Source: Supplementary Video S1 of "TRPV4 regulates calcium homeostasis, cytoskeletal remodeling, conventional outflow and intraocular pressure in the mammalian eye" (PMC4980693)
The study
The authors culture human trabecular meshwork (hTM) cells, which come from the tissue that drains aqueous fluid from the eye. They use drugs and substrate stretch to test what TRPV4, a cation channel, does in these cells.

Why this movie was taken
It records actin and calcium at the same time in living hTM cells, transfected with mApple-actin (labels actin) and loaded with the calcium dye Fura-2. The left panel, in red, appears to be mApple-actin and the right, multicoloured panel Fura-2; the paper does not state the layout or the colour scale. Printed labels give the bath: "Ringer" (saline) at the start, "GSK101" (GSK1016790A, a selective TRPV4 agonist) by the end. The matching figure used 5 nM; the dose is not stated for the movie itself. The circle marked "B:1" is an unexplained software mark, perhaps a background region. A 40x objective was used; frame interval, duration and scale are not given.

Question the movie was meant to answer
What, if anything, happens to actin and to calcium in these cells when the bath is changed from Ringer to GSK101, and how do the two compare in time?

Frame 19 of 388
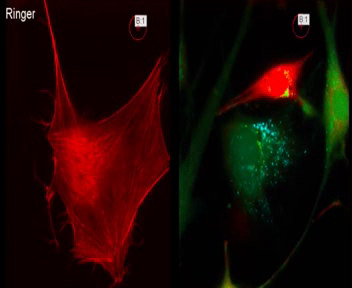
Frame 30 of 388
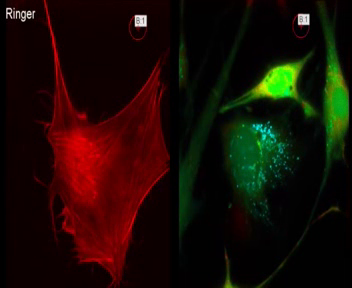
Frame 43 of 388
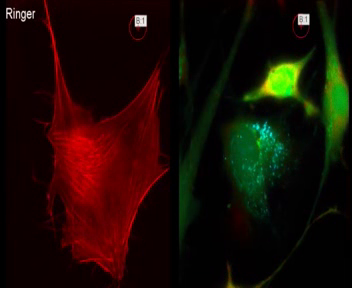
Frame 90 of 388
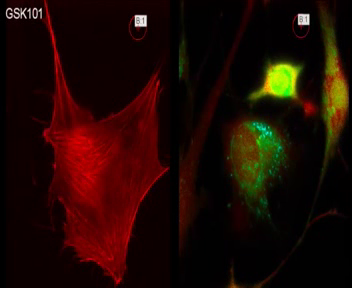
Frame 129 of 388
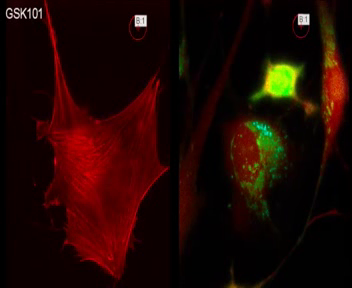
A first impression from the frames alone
A small bulge keeps a calcium state separate from, and sometimes opposite to, the cell body it seems attached to. Seen: at frame 19 the whole small cell shifts while the bulge stays at baseline; at 23 the body has recovered and the bulge shifts alone. After GSK101 it is shifted at 67, back at 78, shifted again by 89, then mostly high to the end with short dips (129, 233, 299, 310), at least one while the body is partly raised. The body shows the reverse pattern: mostly low with short rises. Known: a thin neck slows calcium diffusion, and a compartment with much membrane per volume and few stores can hold high calcium while channels stay open. Inference: either the bulge is a compartment with dense TRPV4 or weak extrusion, so part of one cell sits in sustained calcium while the rest pulses, or it is the tip of another cell. The dips resemble brief channel closure or bursts of extrusion. A dim region with imperfect background subtraction could also sit at the high end of the ratio.

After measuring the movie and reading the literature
Small bulge mostly ignores neighbouring cell body's calcium
In one movie, a small blob that seems to hang from one eye-drainage cell mostly shows calcium-dye colour changes unrelated to those of the cell body (it joined one of the four body events where this could be judged), but whether it is a part of that cell, a sealed-off piece or another cell cannot be told.

What cannot be settled comes first. The movie has no membrane or nuclear label, no TRPV4 antagonist and no raw wavelengths, so whether the bulge is continuous with the cell, and why its signal rises, are untested. Everything below is one bulge in one movie.

The first reader saw a bulge beside a small trabecular meshwork cell whose calcium colour seemed separate from, sometimes opposite to, the cell body. Separate holds, mostly; opposite does not.

I tracked the bulge through 388 frames and measured the red fraction of the ratio display. The body has seven distinct events. In three the bulge was already near the red end, so a rise could not show. In the four informative ones it failed to join three (frames 7, 19, 157) and joined one (60-65). The bulge had three rises of its own before its plateau, two alone (23, 67-71) and one shared. The cell's opposite process joined five of six body events in which it could be measured. Agonist is labelled from frame 55; from about 86 the bulge sits above 0.9 in 74% of frames, with dips. The plateau is clipped.

Overall correlation is near zero before and after drug, also in unclipped frames (0.18 and -0.15, not significant). The same test finds the body's other process (0.96, 0.89) and the two halves of the bulge (0.95, 0.98). A map seeded on the bulge finds only the bulge. Dips show no consistent reverse change in the body. Dimness is unlikely to explain it: brightness rises with ratio and the bulge was low at baseline.

Several measurements speak against full separation. Frames 60-65 are shared. Neck brightness exceeds summed halos in all six time blocks, so there is a physical bridge. The cell's undoubted left process was itself high alone at frame 60, so brief differences occur in connected parts. And the bulge moves toward the body. I therefore rate a sealed, tethered remnant and an attached bulb with a restrictive neck about equally, with another cell's tip possible.

The paper does not show this: Fig 4 plots one trace and the transfected cell's actin; Figs 2 and 3 and the supplement do not address it. GSK101-evoked oscillations in these cells are known (PMC9008486), as are local TRPV4 signals in endothelium and process-restricted signals in glia. What is left is a single, ambiguous instance of a known kind, of modest interest.

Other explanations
1) Attached bulb with a restrictive neck plus local influx or weak extrusion (about 35%). For: bridge excess in 6 of 6 time blocks, shared event 60-65, solo left-process event at 60, retraction toward the body. Against: 3 of 4 informative body events not shared; zero correlation at baseline; long plateau with body low. The neck colour gradient cannot be separated from blur.
2) Tip of another, mostly unseen cell (about 25%). For: independence; faint distal tail toward the right-hand cell at frames 1-12. Against: no other visible pixels share its trace; right-hand cell r=0.14, p=0.20; moves toward the small cell.
3) Display, background or dim-region artefact (about 5%). Against: brightness rises with ratio, well above background, low at baseline, halves agree. Clipping is nevertheless real and hides the plateau level and any rise during 3 of 7 body events.
4) Dying or leaky piece: a variant of the isolated remnant; repeated falls to 0.55-0.65 speak against simple permanent leak, but it is not tested.

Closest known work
Nearest: PMC9008486 (opened): GSK101 evokes TRPV4/TRPM4-dependent calcium oscillations in human TM cells. Same drug, cell type and fluctuations; passages read give per-cell traces. Left as new: one bulge whose signal mostly differs from the body it adjoins.
PMC6692577 (opened): in endothelium GSK101 gives small localised calcium spikes, then slow global rise and waves; heterogeneous cells. Same agonist and local signals; no necked bulge with a separate plateau.
PMC8806189 (opened): Müller glial lateral processes often have calcium transients independent of the stalk, in identified cells; different cell and trigger.
PMC11974816 (opened): TRPV4-mediated local calcium at fibroblast lamellipodia.
PMC4421034 (opened): review of local calcium pulses in migrating cells.
Migrasome reviews PMC7617726 and PMC9786993 (abstracts only): detaching swellings on retraction fibres. A last search for calcium signals in migrasomes or cytoplasts gave no match.

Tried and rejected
Reverse pattern: not supported (correlation near zero; two of 11 dips at high body values). Repeated frames: none. Dim-region red bias: not seen at baseline. Bulge driven by right-hand or transfected cell: no significant correlation. Clipping as the sole cause of zero correlation: rejected, unclipped frames give 0.18 and -0.15, neither significant, but power is low (83 and 98 frames). Bridge as mere blur: rejected by halo subtraction, weakest in frames 86-200 (excess 10). My earlier statement that other cells are uniformly coherent is withdrawn: the left process was high alone at frame 60, and only some cells were seeded. Thin process at bottom right: too faint. Frame interval: not recoverable; Fig 4j does not line up cleanly with the movie, so no diffusion times are claimed.

